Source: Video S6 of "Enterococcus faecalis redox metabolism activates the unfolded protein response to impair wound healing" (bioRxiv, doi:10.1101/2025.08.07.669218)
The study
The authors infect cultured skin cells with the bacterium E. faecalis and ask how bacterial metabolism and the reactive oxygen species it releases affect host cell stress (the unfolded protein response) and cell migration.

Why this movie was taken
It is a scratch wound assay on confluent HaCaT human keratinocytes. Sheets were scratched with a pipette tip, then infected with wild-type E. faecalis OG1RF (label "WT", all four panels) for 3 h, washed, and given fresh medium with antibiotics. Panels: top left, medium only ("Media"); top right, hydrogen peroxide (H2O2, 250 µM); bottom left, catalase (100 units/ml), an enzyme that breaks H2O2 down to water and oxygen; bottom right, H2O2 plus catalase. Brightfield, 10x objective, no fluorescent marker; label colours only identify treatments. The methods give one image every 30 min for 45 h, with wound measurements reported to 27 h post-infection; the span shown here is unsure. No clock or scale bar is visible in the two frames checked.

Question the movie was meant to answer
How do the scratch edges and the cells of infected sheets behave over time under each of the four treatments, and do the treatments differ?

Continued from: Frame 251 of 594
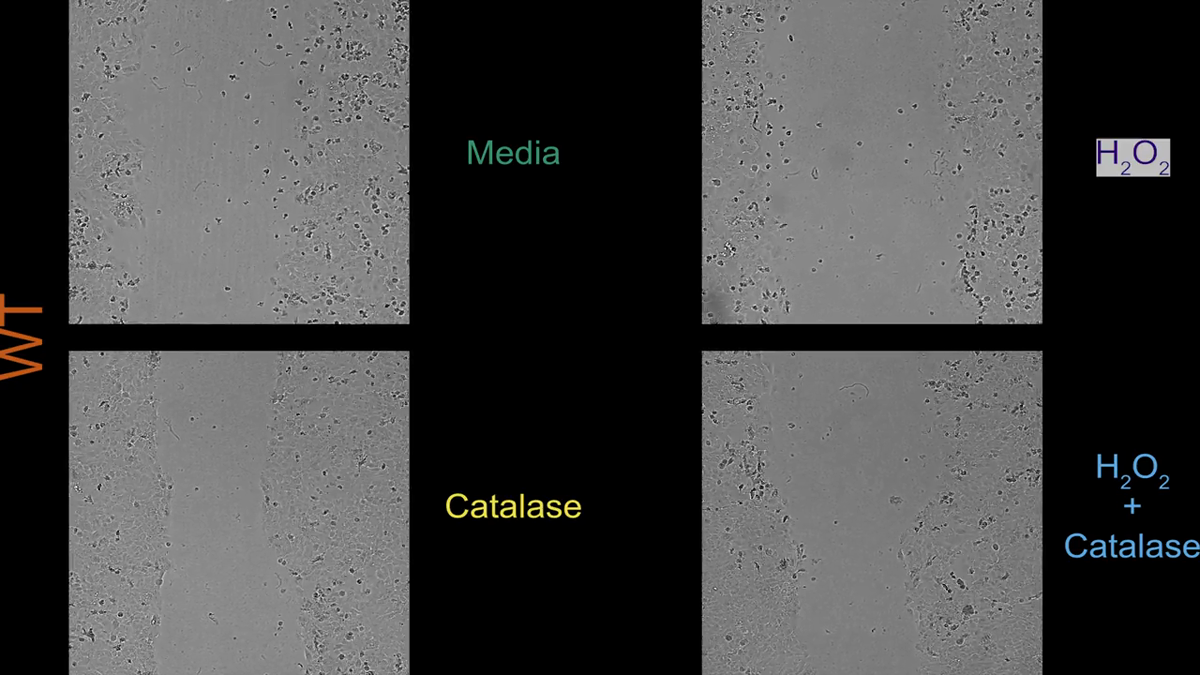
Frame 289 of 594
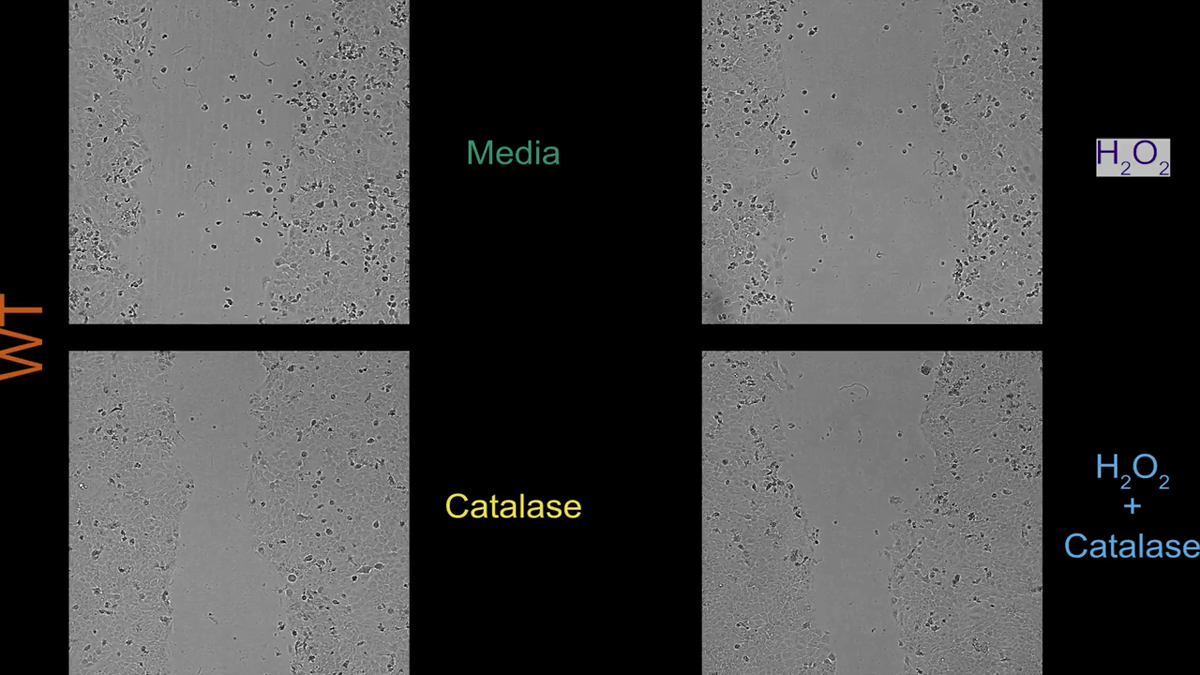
The infected keratinocytes are still closing their wounds collectively, and the catalase-treated sheets keep the lead. In catalase alone, both fronts advance gradually, narrowing the upper and middle gap by roughly a third, while the recessed lower right trails. In H2O2 plus catalase, the lower fronts converge further. The lagging upper right margin now joins in: flat cells push past the dark clumps and form a smooth, scalloped front. Surviving cells there have probably regained enough adhesion and protrusion to bypass or carry the debris, so clumps delay an edge without blocking it.

Media narrows modestly while its sheet sheds or kills more cells: dark, compact bodies become densest there, crowd the right side, and lie scattered across the gap in roughly twice the earlier number. H2O2 gains a similar modest amount, including a slightly advanced upper right front, with far fewer bodies in its gap. Both wounds end only a little narrower than they began. Because shedding is heavier in media than in H2O2, added peroxide does not explain it; infection, crowding or the well itself may.

Packed, cobblestone-like outlines become clearer in all four sheets, though sharper imaging contributes, so the unbroken moving fronts remain better evidence of cohesion. Cell division could add to the advance, but cannot be separated from migration here.

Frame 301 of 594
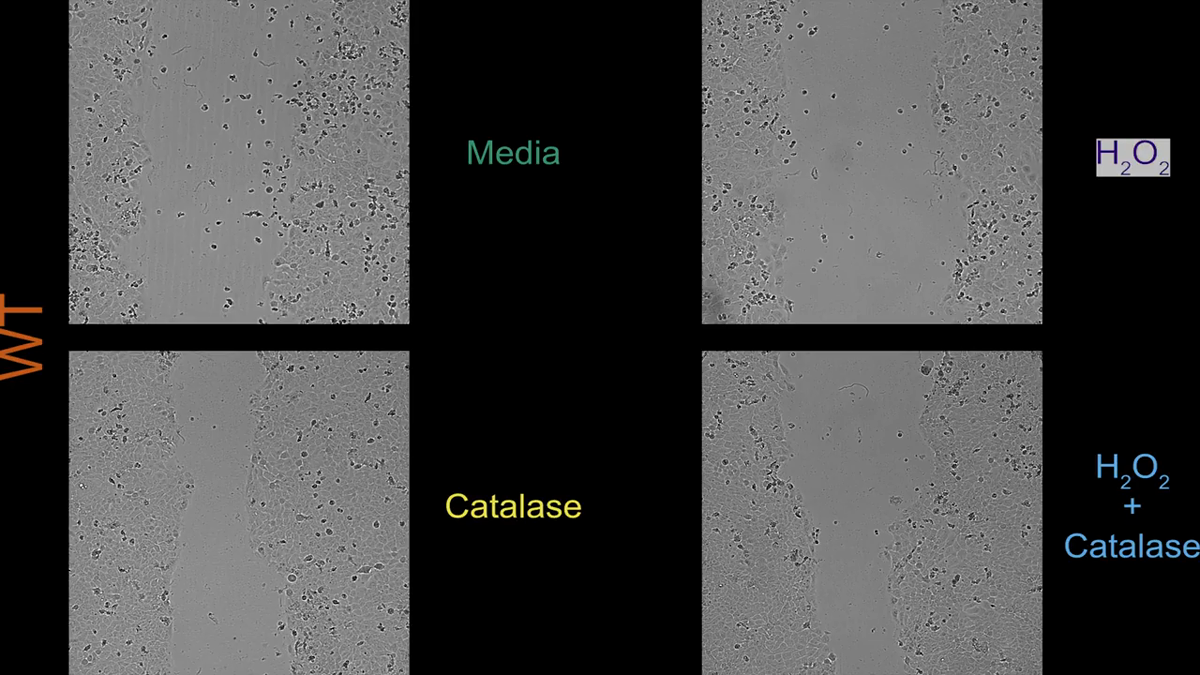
No new stage of the infected sheets is shown here. The picture already reached at the start of this interval is simply held, so the unchanged fronts, bulges and clumps are not a pause in migration and say nothing about whether the cells had stopped.

The held picture gives the end state. Catalase alone is narrowest in its upper and middle parts, and the lower H2O2 plus catalase fronts stand close together. Both wounds are a little over half as wide as at the start. Media and H2O2 are still nearly as wide as when scratched, having mainly recovered ground lost to their early retreat, and dark, probably dead bodies lie across the media gap.

Cell outlines sharpen abruptly in all four sheets at the last frame although every cell stays in place. That is the same image redrawn with more detail, not tightening junctions, so the earlier advance of unbroken fronts remains the evidence that these sheets move as connected layers.

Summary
A cut keratinocyte sheet normally closes when edge cells extend actin-driven protrusions, grip the substrate through integrins and pull followers through their junctions. Here the infected sheets first lose ground. Up to about frames 100-140 their margins retract, leaving smooth, empty strips behind the original scratch edge. Gaps widen by over a third in H2O2 and in H2O2 plus catalase, by about a quarter in media, and least, mainly at the upper right, in catalase alone. Dark, compact cells accumulate meanwhile, probably contracting or dying. From about frame 139 the sheets turn and advance as connected layers. By the last image catalase alone has closed roughly half its starting gap. H2O2 plus catalase has also closed nearly half, about 60% in its lower part but much less above. Media and H2O2 mostly only regain lost ground, ending roughly 5-20% narrower than they began. A likely model is that peroxide retained from infection hinders recovery of protrusion or adhesion, and catalase relieves it. The file holds 49 distinct images, each repeated for about six frames; the last appears at about frame 289 and is then held to frame 594. At the stated 30 min per image this is about 24 h, with the turn near 11-12 h; no clock confirms it.

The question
The movie answers it largely, for one field per treatment. All sheets retreat or stall, then migrate, and the clear difference is with or without catalase (frames 181-289). Both catalase wells end slightly over half their starting width, catalase alone more evenly. Media and H2O2 cannot be separated: H2O2 retreats further but then advances about as far, so added peroxide has no clear further effect. Catalase outperforming media suggests that infected cultures retain inhibitory peroxide without any being added. In the matching uninfected movie (Video S5), media and both catalase wells close by about two-thirds with little retraction, and even H2O2 closes by about 40%, so infection probably slows closure here and catalase only partly restores it. Uneven scratch debris, single fields and no peroxide-deficient bacterium in this movie leave the cause unproven, and no wound has closed when imaging stops.

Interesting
1. Infected sheets retract before advancing (to about frame 139). Uninfected sheets widen by no more than about 8% (Video S5), and an infected sheet in Video S1 retracts by nearly a third and does not recover, so infection is likelier than handling. Retraction also occurs with H2O2 plus catalase, so peroxide removal after infection does not prevent it. The sequence is fairly sure, the mechanism is not. Labelled actin and paxillin, with myosin inhibition, would separate contraction from lost adhesion.

2. Dark bodies end densest in media, over 300 in the field against about 190 in catalase alone, and scatter into the media gap (frames 219-289). H2O2 has about 220, few of them in its gap, so added peroxide does not explain shedding. Catalase may limit death, but confidence is low because nothing is labelled and dark bodies also build up late in uninfected sheets. Annexin V, a caspase reporter and a dye for dead cells, with cell tracking, would distinguish these.

3. The H2O2 plus catalase sheet retracts far and then advances farthest, its lower front bulging ahead while the upper margin lags (frames 139-289). Local leader groups, uneven debris or different surviving-cell densities could explain this. The pattern is clear, its cause a guess. Traction-force imaging, a scratch-free removable barrier and blocked cell division would separate them.

